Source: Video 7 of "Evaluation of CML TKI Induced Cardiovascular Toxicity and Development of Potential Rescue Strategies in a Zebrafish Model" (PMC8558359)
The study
The authors treat zebrafish embryos with tyrosine kinase inhibitors used or developed for chronic myeloid leukaemia, alone or with other drugs, from 2 to 4 days post fertilization (dpf), then examine morphology, blood vessels and blood circulation at 4 dpf. The line used is Tg(kdrl:EGFP), which marks endothelial cells.

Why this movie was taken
It belongs to a series in which embryos received ponatinib (a kinase inhibitor) together with one of several anti-hypertensive drugs. The printed label reads ponatinib (3 µM) + valsartan (30 µM); valsartan is an angiotensin receptor blocker. Single panel, one live embryo, apparently in transmitted light with natural colour; no fluorescence is evident, so no marker is read out here. Live videos were taken on a Zeiss Axio Zoom.V16 stereo microscope. No untreated or ponatinib-only embryo is shown in this file. Frame interval, playback speed and scale are not given; there is no clock or scale bar.

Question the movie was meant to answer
What is the state of blood circulation in an embryo given both drugs?

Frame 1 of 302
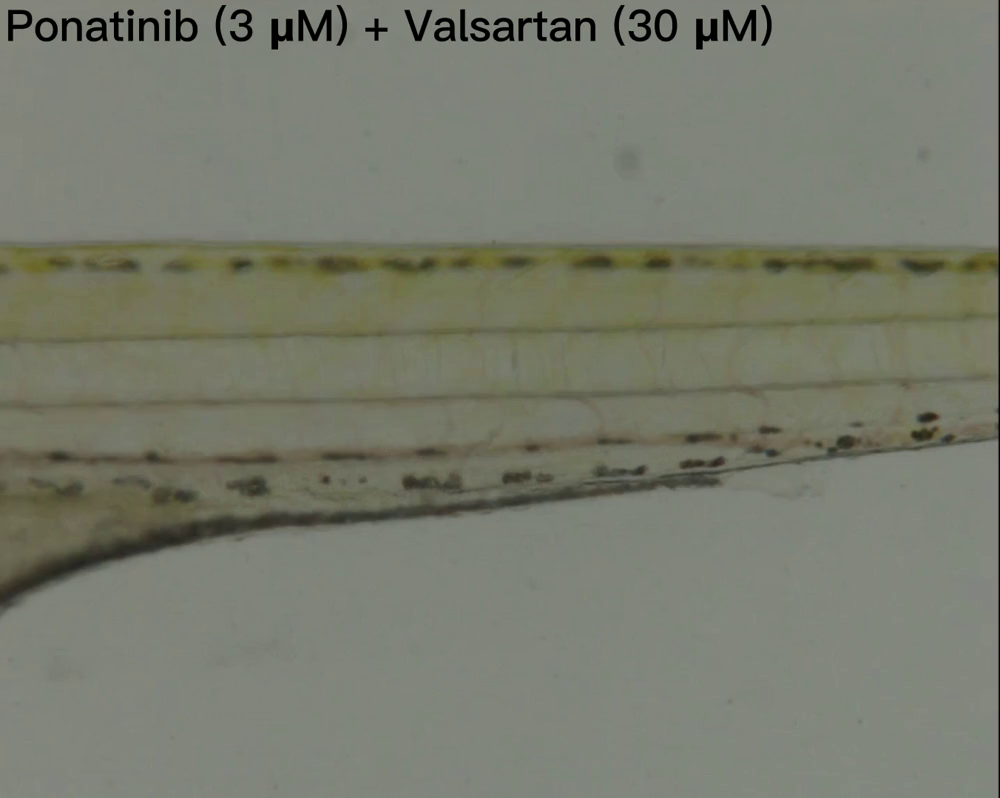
This is the trunk and anterior tail of a zebrafish embryo, probably 4 dpf, seen from the side with the back uppermost and the head beyond the yolk-bearing end. The notochord runs lengthwise between two fine boundaries, flanked by muscle and pigment cells. Normally the heart drives blood tailward through the dorsal aorta, up thin intersegmental vessels between muscle segments, and back through the posterior cardinal vein below. Without a fluorescent readout, haemoglobin-bearing red cells act as the natural tracer of flow.

Ponatinib inhibits BCR-ABL but also VEGF receptors and other kinases that endothelium depends on, and it causes vascular occlusion in patients. Valsartan blocks the angiotensin type 1 receptor; the test is whether blood still circulates when both are present.

At this moment the trunk is straight and its tissue layers are intact. A faint reddish band beneath the notochord, following the ventral melanophores, suggests red cells within an axial vessel, and a thin reddish arc rising from it is probably an intersegmental vessel, though the dim frame makes the tint uncertain. Blood that is present may be flowing or stalled, and a single frame cannot distinguish them. Without a control embryo here, neither drug's contribution can be separated.

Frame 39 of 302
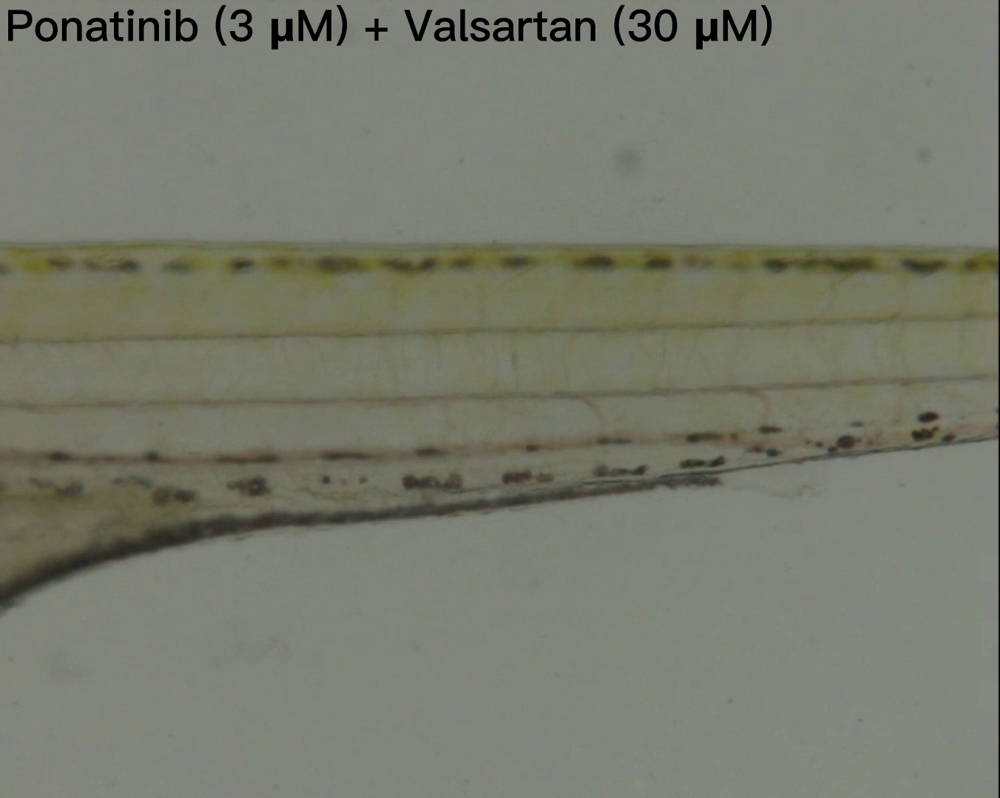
Blood is circulating. Followed frame by frame, red cells and paler gaps in the lower axial band move steadily toward the head, which identifies the band as the posterior cardinal vein. In front of the yolk extension's tip they cover roughly one trunk segment in about 20 frames. Pigment cells and muscle hold still, so body movement does not explain this.

Two thin reddish arcs link the notochord's lower edge with the vein. The more posterior, sharply bent one is emptying into the vein: small groups of red cells appear at its bend near frames 8 and 27, and the first reaches its lower end near frame 17. That downward direction makes it an intersegmental vein, the type that drains a segment into the cardinal vein. The more anterior arc is tinted, but no cells can be followed along it. A faint oblique streak beside the vein fades within the first dozen frames, which fits red cells leaving a small side branch, although image settling at the start could add to it. So the heart is still driving blood through at least part of the trunk, although its beat cannot be read here.

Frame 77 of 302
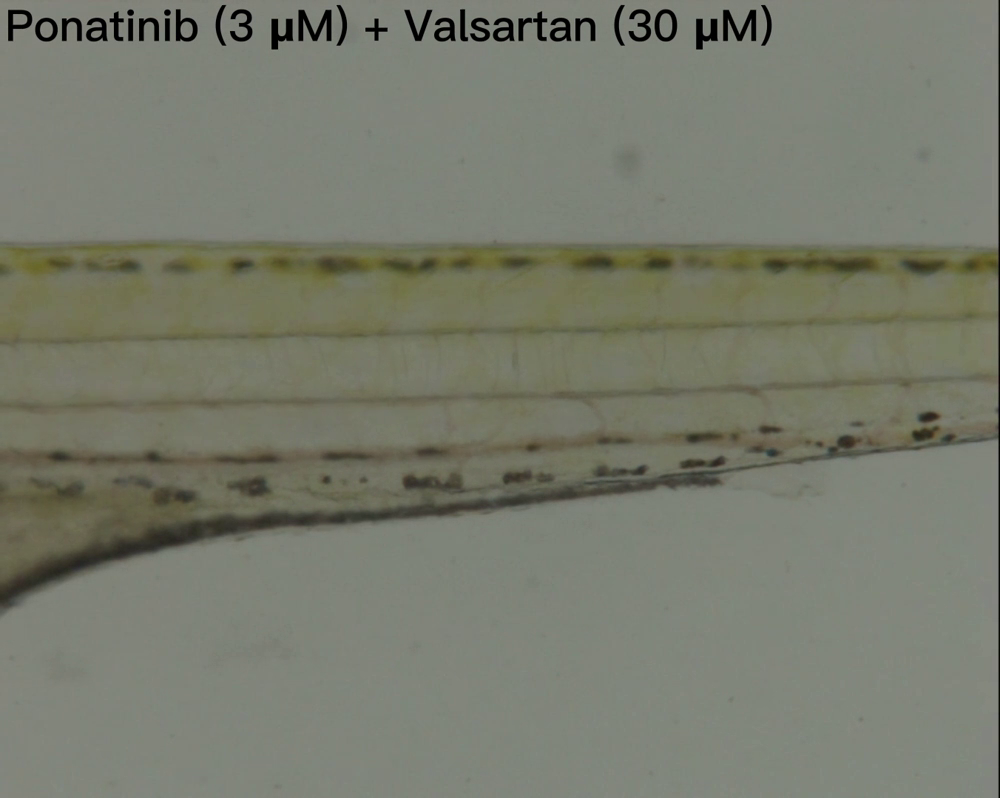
Red cells keep moving in both axial vessels, and in opposite directions. In the lower band they run toward the head at an unchanged pace, about one segment in 20 frames. In the vessel just beneath the notochord the signal is fainter, but a stretch with fewer red cells travels toward the tail, at about one segment in 13 to 16 frames. Opposed flow settles the anatomy: the dorsal aorta lies under the notochord and the posterior cardinal vein below it.

The bent connecting vessel passes several groups of red cells down into the vein, with densest points near frames 44, 59 and 68. Between groups it is paler, as expected when cells travel through a narrow vessel with plasma between them. The more anterior arc keeps its tint without any group that can be followed, so it may be slow, blocked or too faint to read. Perfusion therefore reaches the small vessels, but perhaps not all of them equally.

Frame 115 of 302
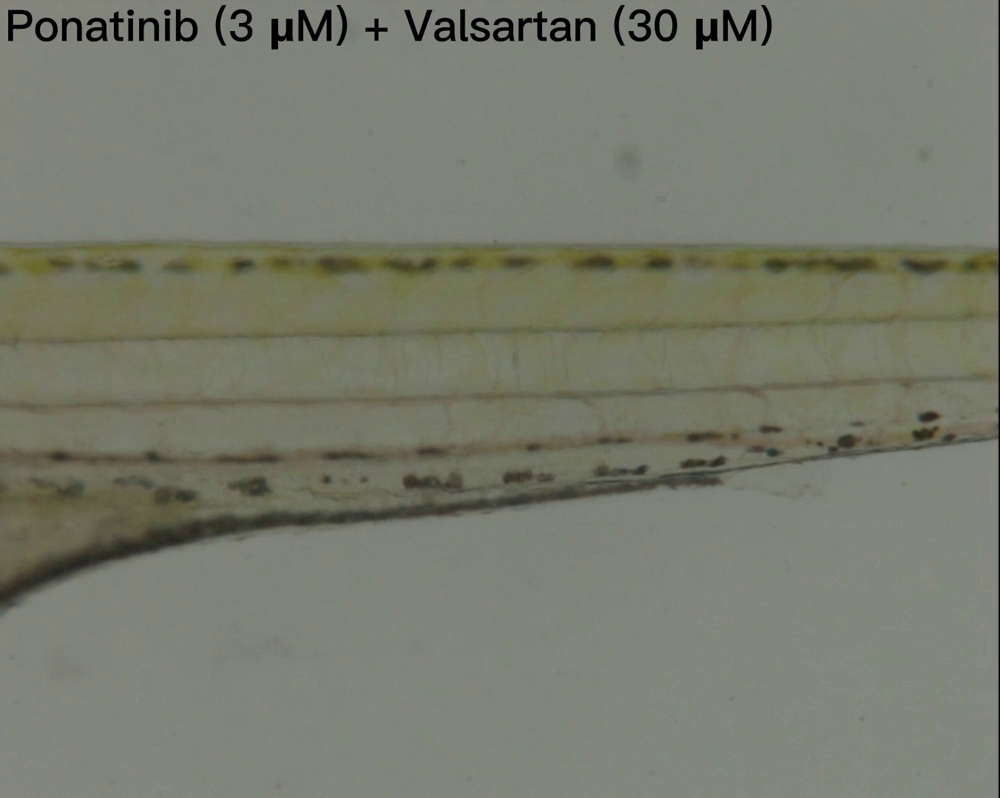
Two separate trains of red cells pass down the bent connecting vessel in this interval, the clearest view so far of a single small vessel being perfused. The first leaves the bend near frame 87 and reaches the lower end about 12 frames later. A paler, cell-poor stretch follows, and then a second train runs down between about frames 103 and 113. Nearby melanophores and muscle stay unchanged, so this is blood and not image noise. Because the trains enter the cardinal vein from above, this vessel drains tissue on the dorsal side, as an intersegmental vein does.

The vein itself keeps carrying cells toward the head, at about one segment in 17 frames near the yolk. In the aorta a cell-poor stretch moves on toward the tail. Arterial supply, small-vessel drainage and venous return are thus all working at the same time. The muscle and notochord keep their shape, so no gross tissue damage accompanies this flow.

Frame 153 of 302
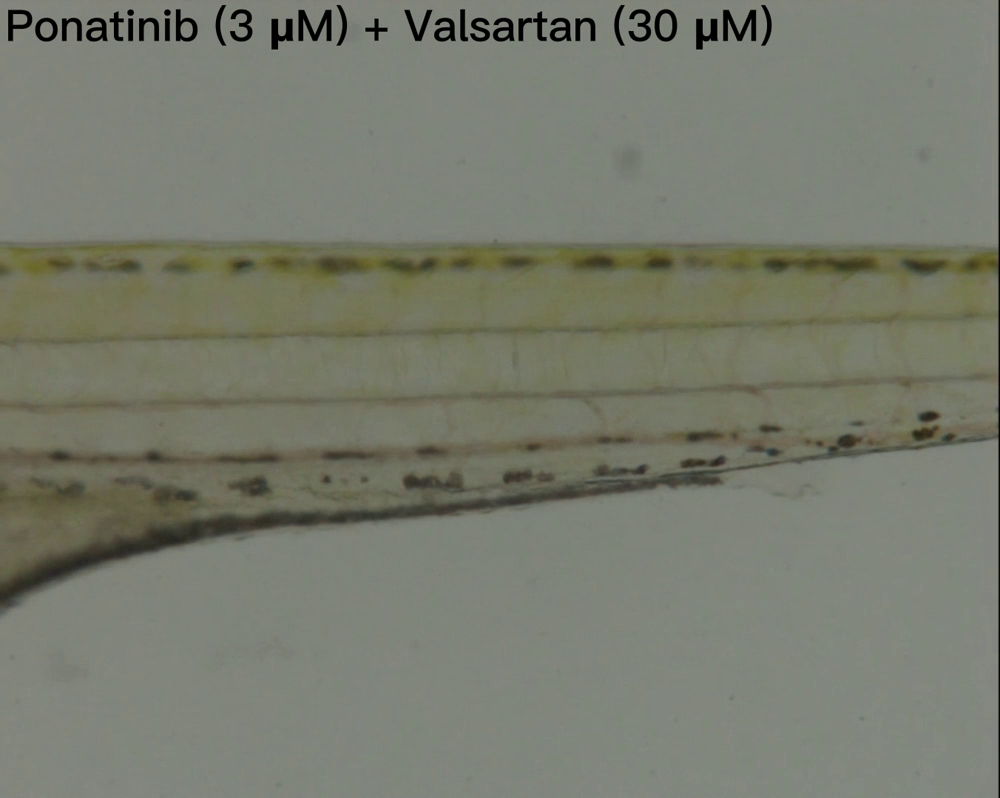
Blood keeps flowing along the same loop. Red cells in the cardinal vein still travel toward the head at about one segment in 17 frames, and the cell-poor stretch in the aorta continues toward the tail, slowing as it goes. A slower aorta farther back is expected if blood leaves through intersegmental arteries on the way, although that loss is not seen directly. The bent connecting vessel carries only thin groups at first, then a dense one enters at its bend near frame 150.

Faint reddish lines also cross the dorsal muscle toward the tail, spaced about one per segment, so they are probably the upper parts of intersegmental vessels. The direction of flow cannot be read there. In the more anterior arc below the notochord, tint persists without traceable passage. The constant overall tint of the axial vessels therefore reflects steady renewal of red cells, not a stalled column.

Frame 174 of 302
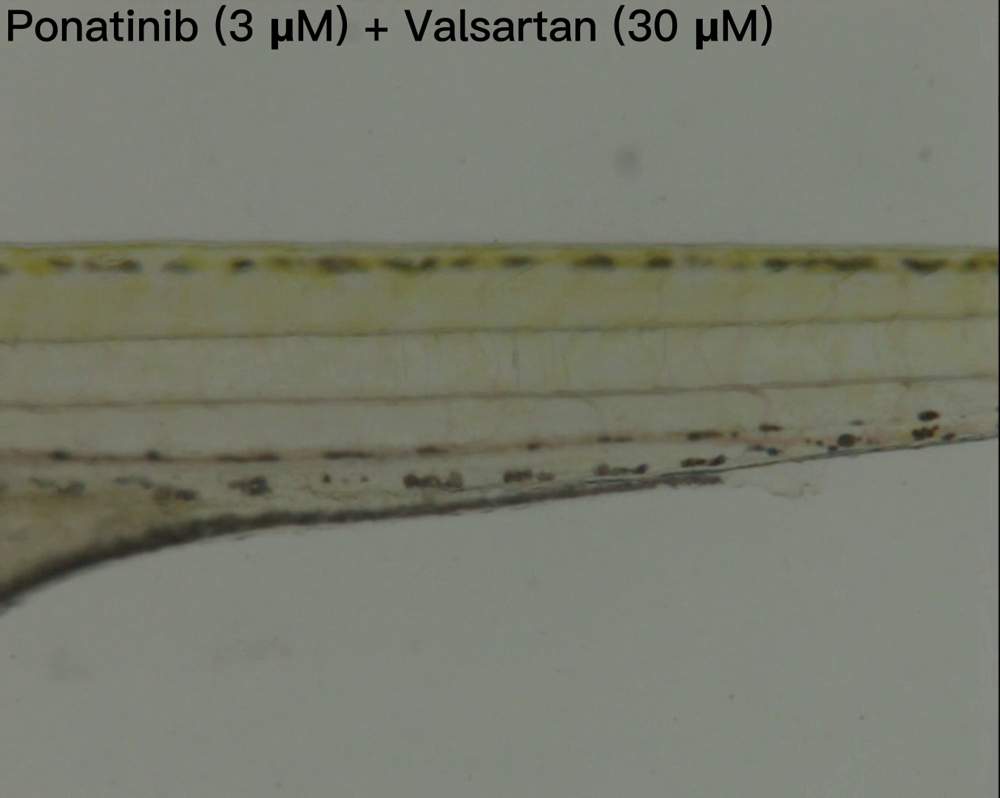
A dense group of red cells finishes its descent through the bent connecting vessel, reaching the cardinal vein near frame 165. The vessel then runs almost empty of cells, so its lower part is faint by the end of the interval. The fading follows the group's passage downward and leaves the neighbouring melanophores and notochord unchanged, so it is a plasma-filled gap and not a loss of focus. Uneven feeding of a narrow vessel is enough to explain it; temporary obstruction upstream is possible but not shown.

The vein meanwhile continues without interruption, carrying red cells toward the head at about one segment in 17 frames, and the aorta keeps moving blood toward the tail. The pause is therefore local to one branch. A failing heart would be expected to slow the axial vessels at the same time, and they do not.

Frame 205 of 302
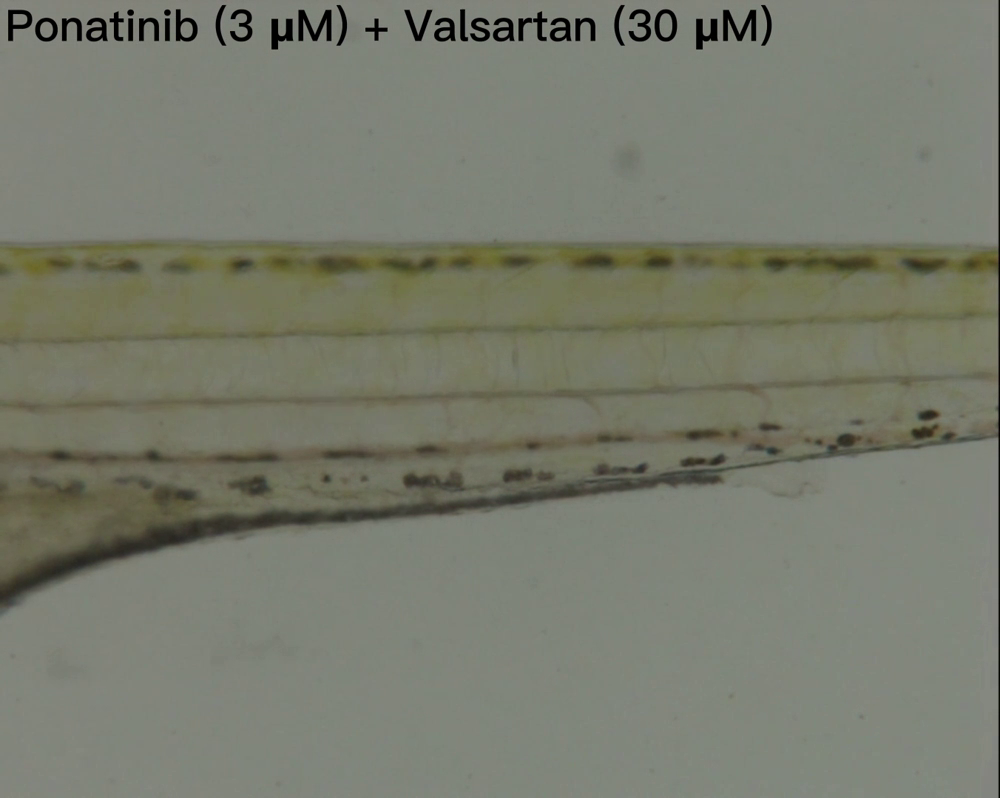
The cardinal vein still carries red cells toward the head at about one segment in 17 frames, while the bent connecting vessel stays poorly filled. Only a weak group appears near its bend around frame 191, and no clear group can be followed into the vein. Its lower part is accordingly faint for most of the interval. Since the vein beside it keeps its pace, the heart is still pumping and the shortage is confined to this branch, probably because few red cells happen to enter it.

A small branch farther forward delivers a dark group into the vein near frame 190, so neighbouring segments drain independently of one another. The embryo shifts by less than a cell's width here, and notochord, muscle and melanophores hold their form. Steady axial flow with intermittent small-vessel filling describes this embryo better than either a stalled column or a uniform stream.

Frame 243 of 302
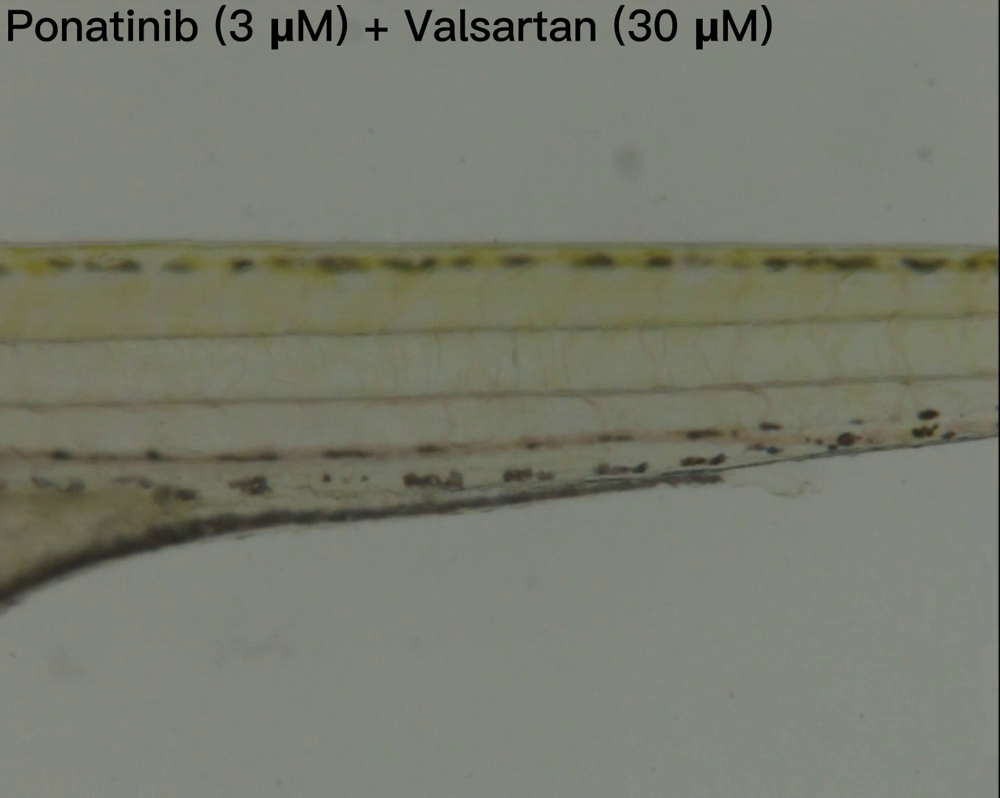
The bent connecting vessel refills. The densest group of red cells in the movie so far gathers at its bend near frame 211, moves down past mid-vessel near frame 216 and enters the cardinal vein near frame 223; a smaller group follows about 15 frames later. The vessel had therefore stayed open during its poorly filled spell, and no lasting plug had formed in it. By the end it is thin again, which is a gap between groups and not a loss of the vessel.

Red cells in the vein travel toward the head throughout. Beside the yolk they pass one segment in about 20 frames, but behind the yolk extension, in the tail, a cell-poor stretch creeps forward at only about a quarter of that speed. Flow that quickens toward the head fits a vein collecting blood from successive segmental branches, although a wider or plexus-like tail vein would also slow the cells there.

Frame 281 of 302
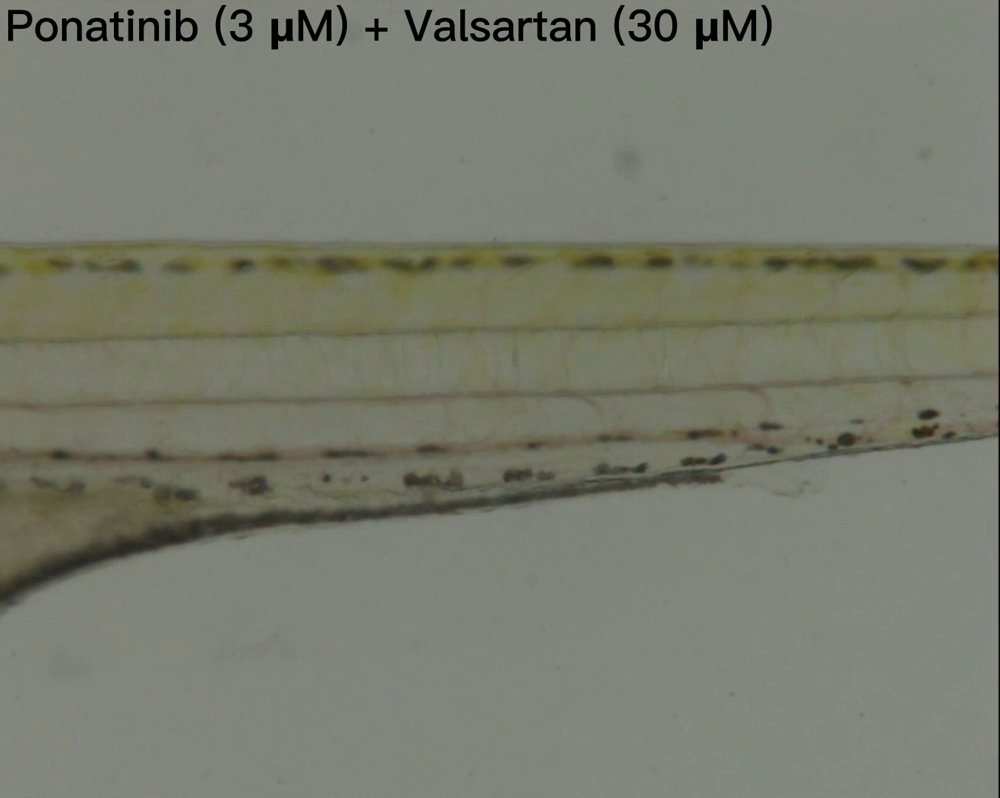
The bent connecting vessel is again draining regularly. A small group of red cells passes near frame 243, another moves from bend to vein between about frames 255 and 265, and a denser one enters near frame 276. Its distinctness at the end is this new filling. Each group can be followed along the vessel while melanophores and muscle stay fixed, so the cause is refilling of the branch and not a change in image quality.

The cardinal vein carries cells toward the head at about one segment in 20 frames or slightly slower, and the pale, cell-poor stretch in the tail vein continues to creep forward. In the aorta a faint stretch still travels toward the tail. The circulation is therefore sustained despite ponatinib's action on endothelial kinases. Whether valsartan contributes cannot be judged from this embryo alone.

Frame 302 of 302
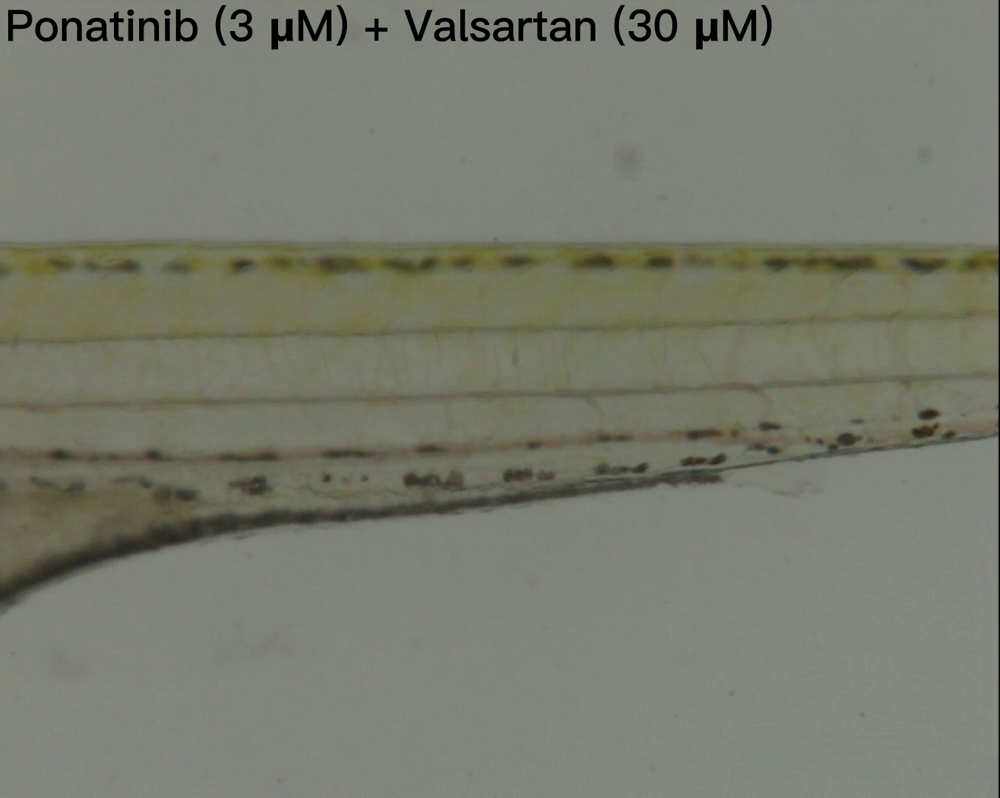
The circulation is still running as the movie ends. A group of red cells descends the bent connecting vessel and reaches the cardinal vein near frame 295, with another entering behind it, and the vein continues to carry cells toward the head. The interval is too short to say whether the slightly lower vein speed is a real decline.

Across the whole recording, blood moves tailward in the aorta, down through at least one intersegmental vein, and headward in the cardinal vein, so the trunk loop is both open and perfused. Small-vessel filling is uneven: the bent vessel alternates between dense groups and nearly empty spells, while the more anterior arc is tinted without visible passage. Muscle and notochord stay straight, with no visible haemorrhage or pooling here. The heart is out of view and no beat can be separated in the flow, so cardiac rhythm and output remain unknown. Any protection by valsartan would need ponatinib-only embryos, compared in numbers.

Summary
A zebrafish embryo's heart pumps red cells tailward through the dorsal aorta, through intersegmental vessels, and back by the posterior cardinal vein. Ponatinib can disturb this because it inhibits VEGF receptors and other kinases that endothelium uses. Valsartan blocks the angiotensin type 1 receptor. Haemoglobin makes red cells a natural tracer here.

From frame 1 to frame 302 this loop is running. Red cells move toward the head in the lower band, the cardinal vein, and cell-poor stretches move toward the tail just beneath the notochord, in the aorta. A sharply bent connecting vessel drains into the vein as an intersegmental vein: separate groups of red cells run down it at about frames 87 to 99, 103 to 113, 211 to 223 and 255 to 265, and it is poorly filled from about frame 165 to 205. The vein covers about one trunk segment in 17 to 20 frames beside the yolk, and is about four times slower in the tail. The trunk stays straight, with notochord and muscle intact and no visible haemorrhage. Real speeds are unknown, since the movie has no clock, scale or stated frame interval.

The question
Blood circulation is present in this embryo, exposed to both drugs: the aorta, the cardinal vein and at least one intersegmental vein are perfused throughout. It looks slow. In the same study's DMSO movie, features in the vein and aorta travel roughly three to four times as far per frame, if magnification and frame interval match. In the study's ponatinib-only movie at the same dose, red tint remains but no travelling red cells are detectable, whereas they are in the ponatinib plus azilsartan movie. In other work zebrafish blood flow fell from 1 ppm ponatinib and was absent at 2 ppm (PMC9570146). The comparison fits partial preservation of flow by valsartan, but it rests on one embryo per condition, so embryo-to-embryo variation could also explain it. The heart is out of view, and no beat could be separated in the flow.

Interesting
Small-vessel perfusion is uneven. The bent vessel alternates between dense groups and nearly empty spells while the vein beside it keeps flowing, and the arc in front of it is tinted without traceable passage. Red cells may be shared unevenly at branch points, or some branches may be partly blocked. I am confident of the bent vessel's flow, but less so of the anterior arc's stasis, because it is faint. Comparing kdrl:EGFP with a red-cell reporter such as gata1:DsRed would separate slow, blocked and merely faint vessels.

The slow flow could come from a weakened heart, narrowed vessels or raised resistance, and this movie cannot tell them apart. Filming the heart and measuring aortic diameter and velocity at high speed, in all dose groups, would.

Beneath the vein, along the gut near the yolk, faint material also shifts toward the head. It could be gut motility or blood in an intestinal vessel; confidence is low, and a closer view with an endothelial marker would decide. The thin, translucent strand behind the yolk extension is probably ordinary tissue of the vent and fin fold, since similar strands appear there in the DMSO, imatinib and ponatinib movies.

